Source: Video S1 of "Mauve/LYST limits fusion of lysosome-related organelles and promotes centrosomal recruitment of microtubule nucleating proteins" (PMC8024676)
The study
The authors study Mauve, the Drosophila counterpart of human LYST, the gene mutated in Chediak-Higashi syndrome, in oocytes and early embryos. One subject is the yolk granules, which are lysosome-related organelles that form in the growing oocyte from yolk proteins taken up by endocytosis.

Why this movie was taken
It follows yolk granule formation during vitellogenesis in a living stage 9 oocyte. The female is most likely wild-type (Oregon-R); a companion movie shows a mauve mutant (mv3/Df), and the file's caption covers both, so the genotype is inferred from file order and the look of the frames. No fluorescent marker is described: the grey signal is autofluorescence of yolk-containing vesicles. Ovaries were dissected in Voltalef 10S oil and imaged on a spinning disk confocal. Single panel, greyscale; one image every 2 min; the printed clock is hh:mm and runs from 00:00 to 03:04. No scale bar is visible in the frames supplied.

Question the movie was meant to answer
How do the number, size, brightness and position of the autofluorescent vesicles in the oocyte behave over time, and do individual vesicles change or interact?

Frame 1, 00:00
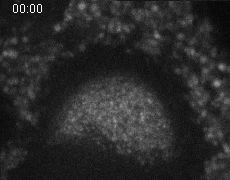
The oocyte is in early vitellogenesis, filling with yolk that will later feed the embryo. In *Drosophila*, fat body and follicle cells secrete yolk proteins, which pass between follicle cells, bind the receptor Yolkless on the oocyte surface and enter by clathrin-mediated endocytosis. Endosomes then mature into yolk granules, lysosome-related organelles that keep their cargo largely undegraded until embryogenesis. Granule size should reflect the balance of uptake, fusion, fission and condensation of contents. Loss of LYST enlarges lysosome-related organelles in other cells, so this presumably wild-type oocyte sets the baseline for asking how Mauve affects that balance.

At this point the yolk compartment consists of many small, dim vesicles, packed so closely that the ooplasm looks finely mottled; only a few slightly brighter puncta stand out, and no large granules are evident. Vesicles occupy most of the visible ooplasm, with no clear enrichment at the cortex. The dark band around the oocyte's dome is probably the columnar follicular epithelium, and the dark region on its opposite, irregular side is probably nurse cells, neither of which stores yolk. The coarser bright bodies beyond the epithelium lie outside the oocyte, probably in ovarian sheath or neighbouring tissue, and should not be counted as yolk granules.

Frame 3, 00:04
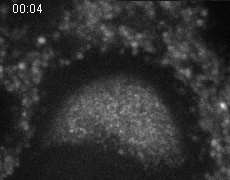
The oocyte's yolk compartment has not measurably matured in these four minutes: the vesicles remain small, dim and tightly packed, and no large granule or clear fusion has appeared. The vesicles are moving, but not independently of one another: over two minutes much of the mottling shifts together by a small distance and can still be recognised, and by four minutes the match has weakened. This is what slow, uncoordinated kinesin-dependent flow, called ooplasmic seething, would do at stages 8-10A (PMC2034408). In other stage 9 oocytes vesicles move at about 20-36 nm/s (PMC5688094), or roughly 2-4 micrometres between images. At that speed neighbours drift along together for a while, but a small vesicle among many like it soon loses its identity, and brief contacts are probably missed. A few brighter puncta near the nurse-cell side are too transient to count as growth.

The oocyte profile looks slightly broader, too quickly for yolk uptake to explain; a shift of the egg chamber through the focal plane is likelier. The surrounding bright bodies move much more than the yolk-filled ooplasm, which fits a contractile muscle sheath, though drift could contribute.

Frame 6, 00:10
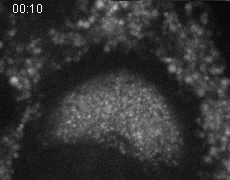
The oocyte's yolk vesicles are still small and closely packed, with no large granule or traceable fusion by ten minutes. The ooplasm is somewhat brighter than at the start, which could mean early concentration of yolk, but individual vesicles do not stand out more strongly from their surroundings. Granules outside the egg chamber also look sharper, so a focal shift may explain much of the brightening.

Beside the nurse cells, yolk vesicles surround a rounded, vesicle-poor pocket, with a thin string of them on its anterior side. The pocket persists while the surrounding vesicles reshuffle, so something probably excludes yolk there. The oocyte nucleus, which lies at the anterior cortex in stage 9, is a good candidate, although an indenting nurse cell is possible without a nuclear marker.

Outside the epithelium, a pair of granules keeps its spacing as it slides along the follicle surface between 00:08 and 00:10. This looks like tissue carried as a block, supporting sheath movement or drift over independent granule transport.

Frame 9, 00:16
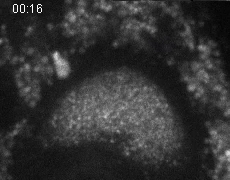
The oocyte is still holding its yolk in many small, dim vesicles, with no sustained enlargement or traceable fusion by sixteen minutes. A bright punctum in mid-ooplasm at 00:12 cannot be followed to 00:14, so it is better explained by a vesicle passing through the optical section than by one growing. The ooplasm as a whole stays about 15% brighter than at the start. Yolk concentration could contribute, but vesicle contrast has not risen and the nurse-cell region brightens too, so a section passing deeper through the egg chamber is likelier.

The vesicle-poor pocket beside the nurse cells persists, but its edge has become less distinct and the thin string of vesicles on its anterior side has broken into scattered puncta. Loose vesicles, rather than a fixed structure, therefore make up that rim.

Outside the follicle, granule clusters on both flanks shift while the oocyte barely moves, favouring sliding sheath tissue over whole-sample drift. A large, bright teardrop body appears there between 00:14 and 00:16. It is too big and sudden to be a growing yolk granule; external tissue or a detached fragment probably moved into focus.

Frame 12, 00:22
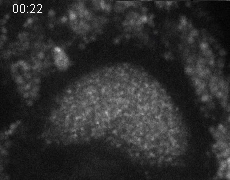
The oocyte's yolk still sits in small, crowded vesicles, but from 00:20 individual vesicles stand out slightly more clearly, by about a tenth in contrast, without becoming measurably larger. Condensation of yolk could begin this way. However, no pair can be followed into a merger, and the oocyte profile broadens sharply at the same time, so a deeper or wider optical section is an equally good explanation.

The vesicle-poor pocket beside the nurse cells is still faintly visible at 00:18, then yolk vesicles occupy its place by 00:20 and remain there at 00:22. If it was the oocyte nucleus, it probably left the focal plane, since the nucleus is normally anchored at the anterior cortex in stage 9. Vesicles moving into a soft gap is the alternative, so the nuclear identification is now less secure.

Outside the follicle, the bright teardrop body persists and rounds into an oval with a brighter tip, which suggests deformable tissue or a cell held near the sheath rather than passing debris.

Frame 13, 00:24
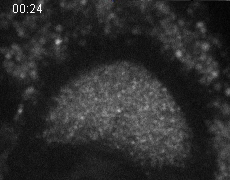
The oocyte's yolk is still divided among many small, dim vesicles. They stand out about as clearly as at 00:20-00:22 and are no larger, so fusion has not followed. Meanwhile the ooplasm as a whole has dimmed from its early peak and its outline has sharpened, which favours a change of optical section as the reason for the clearer vesicles. A few brighter puncta in mid-ooplasm cannot be matched to those at 00:22, so they give no evidence of growth. No clear vesicle-poor pocket has returned beside the nurse cells, leaving its identity open.

Outside the follicle, granular tissue rearranges on both flanks while the oocyte's dome stays nearly in place. This again fits sliding or contracting sheath tissue; in other ovaries, sheath contractions take seconds, so two-minute sampling would show them as jumps. The oval body has faded to a bright spot with a dim remnant, probably by leaving focus, so my suggestion that it was held near the sheath now looks weaker.

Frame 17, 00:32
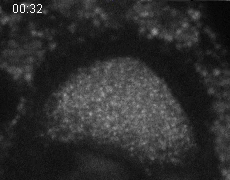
The oocyte's yolk remains in many small vesicles. By 00:32 they stand out no more than they did at 00:16, so the clearer texture of 00:20-00:24 was temporary and gives no evidence of fusion or condensation. A faint glow beneath the oocyte, probably nurse-cell cytoplasm, strengthens, the oocyte's edge is crisper and its flanks shift slightly, so the optical section is probably still changing.

Tissue outside the follicle moves more informatively. On one flank, a granule cluster and its bright leading punctum slide toward the posterior pole, taking shorter steps every two minutes, while a following granule moves the same way but lags, opening a gap. The tissue therefore moves together but stretches. This smooth slowing weakens my reading of these shifts as sampled sheath contractions; slow elastic relaxation or creep of tissue in the oil is likelier here. The dome stays nearly in place, so whole-sample drift alone cannot explain it.

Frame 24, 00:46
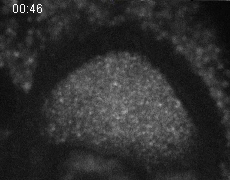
The oocyte still keeps its yolk in many small, crowded vesicles, with no measurable change in their size. A few sharper puncta stand out at 00:44-00:46. Two near the oocyte's flank occupy similar positions in both images, so they may be the same vesicles, perhaps richer in yolk or better focused. Two time points cannot establish growth, and no merger is traceable.

The oocyte's profile becomes rounder, vesicles fill its sparse anterior-lateral corner, and the nurse-cell glow broadens. A changing optical section explains these together better than rapid yolk uptake, although local vesicle flow could contribute to the filling.

Outside the follicle, lagging tissue continues posteriorward through 00:36 while the leading cluster nearly stops. The gap then closes into a more continuous granular band. This supports elastic recoil of stretched tissue, but changing focus and uncertain granule identities after 00:40 limit that reading.

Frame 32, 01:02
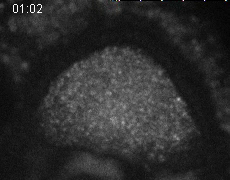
The oocyte's yolk vesicles remain small in the interior, where neither their size nor their contrast has changed since 00:46. Along the lateral cortex they stand out slightly more by 01:00, again without a measurable increase in size. This could reflect yolk loading near the membrane, where uptake occurs, but no merger can be followed. The nurse-cell glow gains a sharper outline and the tissue outside the follicle dims, so refocusing is as likely.

One vesicle does keep its identity. At the flank, a bright punctum sits at almost the same cortical site in every image from 00:46 and is brightest at 01:02, whereas interior puncta cannot be followed for more than about four minutes. Something at the cortex probably holds it; in vitellogenic oocytes a dense actin layer lies under the membrane where young yolk granules form (PMC10898735). Its brightening could reflect yolk loading or better focus.

The oocyte's dome extends posteriorward while the nurse-cell boundary stays in place, so the profile really lengthens rather than drifting; growth and a changing section cannot be separated. Outside the follicle, a tip granule appears to detach as the tissue behind it fades, then disappears itself, so separation is not established.

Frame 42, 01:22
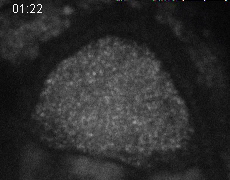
The oocyte still holds its yolk in small, crowded vesicles, with no measurable change in their size across these twenty minutes and no traceable merger.

The cortex does retain some vesicles. The bright flank punctum stays at its site in every image through 01:22; it dims after 01:02, so its brightening was not lasting yolk loading, but it does not leave. On the opposite flank, a punctum followable from 01:12 to 01:22 moves outward with the oocyte margin, while interior puncta cannot be matched for long. Cortical actin or slower flow at the edge could hold such vesicles there.

The oocyte's dome advances steadily posteriorward and its profile enlarges, with vesicles filling the sparse anterior edge. The nurse-cell boundary hardly moves meanwhile, so the lengthening is not whole-sample drift. Growth from yolk uptake and nurse-cell cytoplasm may contribute, but one flank shifts inward and the nurse-cell glow changes, so a tilting or changing optical section could still account for much of it.

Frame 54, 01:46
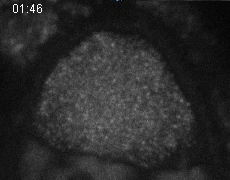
The oocyte keeps its yolk in small, dim, crowded vesicles, with no lasting enlargement or traceable merger. The flank punctum is still at its cortical site at 01:46, an hour after it first stood out, although a second punctum beside it at 01:28-01:32 briefly makes the match less certain. Prolonged retention of one vesicle at the cortex is the simplest reading; a fixed membrane site refilled by successive vesicles is the alternative.

The anterior edge changes more. One lateral corner is indented by a vesicle-poor notch, clearest at 01:26-01:30, which vesicles largely fill by 01:38. Local flow into an expanding corner, or movement of an indenting nurse cell or the oocyte nucleus out of the plane, could do this.

The dome advances only slightly and slowly until 01:42. By 01:46 one shoulder is flatter and the apex more angular, just as granular tissue beside that shoulder rearranges. A dark round area, probably a nurse-cell nucleus, also appears within the nurse-cell glow. Neighbouring tissue may be deforming or tilting the egg chamber, though a focal shift could contribute; yolk uptake is too slow to explain it.

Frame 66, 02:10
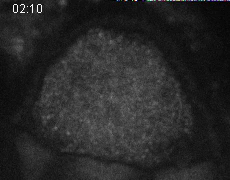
The oocyte still stores its yolk in many small vesicles. The ooplasm ends slightly dimmer and its vesicles stand out a little less, but their apparent size is unchanged. Tissue outside the follicle keeps its brightness, so a general loss of focus or illumination does not explain this; bleaching of the yolk signal or a shift of the section within the oocyte is likelier than yolk loss.

The long-held flank punctum stays at its cortical site until about 01:54, then can no longer be told apart from its neighbours: it had been held there for about 70 minutes. On the opposite flank, bright puncta recur in the anterior-lateral corner at 01:50-01:54, 02:02 and 02:10, but cannot be linked into tracks. Sparse surroundings probably make single vesicles easier to see there, so this is not evidence of growth. A brighter row along that flank's cortex, clear at 01:58-02:06, fades by 02:10, so cortical residence varies from minutes to about an hour.

The other anterior corner loses vesicles from about 01:58 and stays sparse. A nurse cell pressing inward or a tilt could do this; the dark area I called a nurse-cell nucleus also disappears, favouring a changed section. The angular apex and flattened shoulder largely persist, suggesting sustained deformation rather than a brief sheath contraction.

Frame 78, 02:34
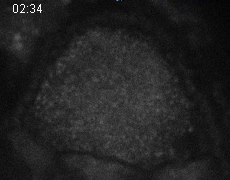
The oocyte still keeps its yolk in small, crowded vesicles, and the ooplasm continues to dim without any granule enlarging. The nurse-cell glow and outer tissue now dim as well, though less, so bleaching remains a better explanation than yolk breakdown, since stored yolk is normally kept until embryogenesis. A mid-ooplasm punctum at 02:26 is gone by 02:30, so it probably just crossed the optical section.

Cortical vesicles again behave differently: on one lateral flank a bright punctum, joined by neighbours, stays at nearly the same site from 02:20 to 02:34, shifting only slightly. This adds a second flank to the evidence for retention at the cortex, although replacement by successive vesicles cannot be excluded.

The sparse anterior corner becomes a rounded, vesicle-poor pocket by 02:34. It lies on the oocyte side of the dark nurse-cell boundary, which weakens my suggestion of an indenting nurse cell. The stage 9 oocyte nucleus is anchored where the anterior and lateral membranes meet (PMC5414183), so the nucleus coming into focus is likelier, though unproven without a marker.

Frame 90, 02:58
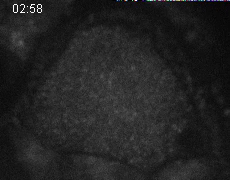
The oocyte still keeps its yolk in small, crowded vesicles; none visibly enlarges or merges. The ooplasm grows dimmer, most likely from bleaching or a focal change. Isolated bright vesicles appear in mid-ooplasm at 02:50 and nearer the nurse cells at 02:54, but neither can be followed to the next image, as expected if transport or flow carries them through the optical section.

The cortical group on the lateral flank disperses after about 02:36, but another punctum takes up a site on the same flank at 02:48 and stays until 02:56, brightest at 02:54, before it is lost by 02:58. Cortical vesicles thus remain in place for several images when interior ones do not, though this stay is short.

The vesicle-poor pocket stays in its anterior corner throughout and becomes more sharply rounded, about a fifth as wide as the oocyte, while vesicles along its inner edge reshuffle. That stability fits the anchored oocyte nucleus better than a chance gap between vesicles, although its lateral border is faint and a neighbouring cell remains possible.

Granules become clear beside the oocyte's flank from about 02:38, in a row along the follicular epithelium. They lie outside the ooplasm, probably in follicle cells or sheath, and do not show yolk uptake.

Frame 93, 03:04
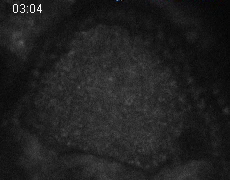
The oocyte ends the three hours with its yolk still divided among many small, dim, crowded vesicles, and none enlarges or traceably merges in these last six minutes. A bright vesicle at 03:02 may reappear slightly displaced at 03:04, but its neighbour does not, so mobility and focus still defeat tracking in the interior. Beside the nurse cells, a loose group of vesicles occupies the oocyte's anterior tip throughout while individual puncta rearrange.

The vesicle-poor pocket in the anterior corner is still there at 03:04, slightly softer in outline. Its persistence still favours the anchored nucleus, without proving it.

Across the movie, vesicle size never measurably increased, so this oocyte shows no shift toward larger granules. Vesicles probably keep exchanging positions while uptake, fusion and fission stay roughly balanced. In the companion movie, taken at the same interval, vesicles do build large bright granules within about an hour and a half, so fusion on that scale would not have been missed here. Single fusion or fission events between small vesicles could be, and the dimming could hide modest growth. The movie therefore supports a small-vesicle baseline for comparison with *mauve*, not an absence of fusion.

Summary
A vitellogenic *Drosophila* oocyte takes up yolk proteins through Yolkless-dependent endocytosis, and its endosomes mature into yolk granules, lysosome-related organelles that store cargo for the embryo. Granule size should depend on the balance of uptake, fusion, fission and condensation. Here, small, dim, autofluorescent vesicles crowd the ooplasm from 00:00 to 03:04, and their apparent size never measurably increases; individual vesicles only stand out slightly more at 00:20-00:24. In the interior they keep exchanging positions, so that the pattern is partly recognisable after two minutes and largely lost by about six, as slow stage 9 seething would produce. At the lateral cortex some stay put, one site holding a bright punctum from 00:46 to about 01:54. The oocyte profile more than doubles in area by 02:00. From 00:24 the posterior pole advances ever more slowly while the nurse-cell boundary hardly moves, lengthening the profile by about 40%, so drift is not the cause. Growth may contribute, but blurred early edges and a strengthening nurse-cell glow show that the optical section also changes. The ooplasm dims from about 01:00, most steeply after about 02:05, most likely through bleaching or focus. A vesicle-poor anterior pocket, possibly containing the nucleus, is distinct from about 02:34 to the end.

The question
The movie answers partly. Vesicles stay numerous and small, with no enlargement (compare 00:00, 00:46, 02:10 and 03:04); crowding prevents a count. Brightness rises about 15% by 00:16, then ends at roughly half its peak, but yolk content cannot be separated from bleaching and focus. Vesicles occupy most of the ooplasm, without lasting cortical enrichment, yet the few that can be followed for long lie at the cortex: interior puncta are lost within about four minutes. No fusion or fission is traceable, and brief events between small vesicles could be missed. Large-scale fusion would not be: in the companion movie, at the same two-minute interval, vesicles form large bright granules from about 01:10 onward. That contrast supports reading this oocyte as the wild-type, small-vesicle baseline, although one oocyte of each kind cannot by itself show what Mauve does.

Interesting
1. A bright punctum holds one cortical site for about 70 minutes, and others on the opposite flank for shorter times (02:20-02:34, 02:48-02:56), while interior vesicles move away. Cortical actin could tether young granules, or flow could be slower at the edge; a fixed uptake site refilled by successive vesicles is also possible. Confidence is good in the persistence, low in the cause. Faster imaging with labelled yolk protein and an actin marker would test this.

2. Vesicles exclude a rounded anterior corner from 02:34 onward while its inner edge reshuffles. The anchored oocyte nucleus could occupy it; a neighbouring cell is possible. Moderate confidence. A nuclear-envelope marker with z-stacks would test this.

3. Vesicles fill the enlarging oocyte profile rather than leaving vesicle-poor ooplasm. New vesicles might keep pace with growth, or flow might spread existing ones. Low confidence, because the section changes. Volumetric imaging with labelled yolk protein, in control and *yolkless* oocytes, would separate uptake from redistribution.

4. A row of granules becomes clear along the oocyte's flank from about 02:38, outside the ooplasm. They could be follicle-cell lysosomes, lipid droplets or secretory cargo, or sheath granules. Confidence is good that they lie outside the oocyte, low on identity and on whether they are new rather than newly in focus. Membrane, lysosome, lipid and yolk-protein markers in z-stacks would distinguish these.

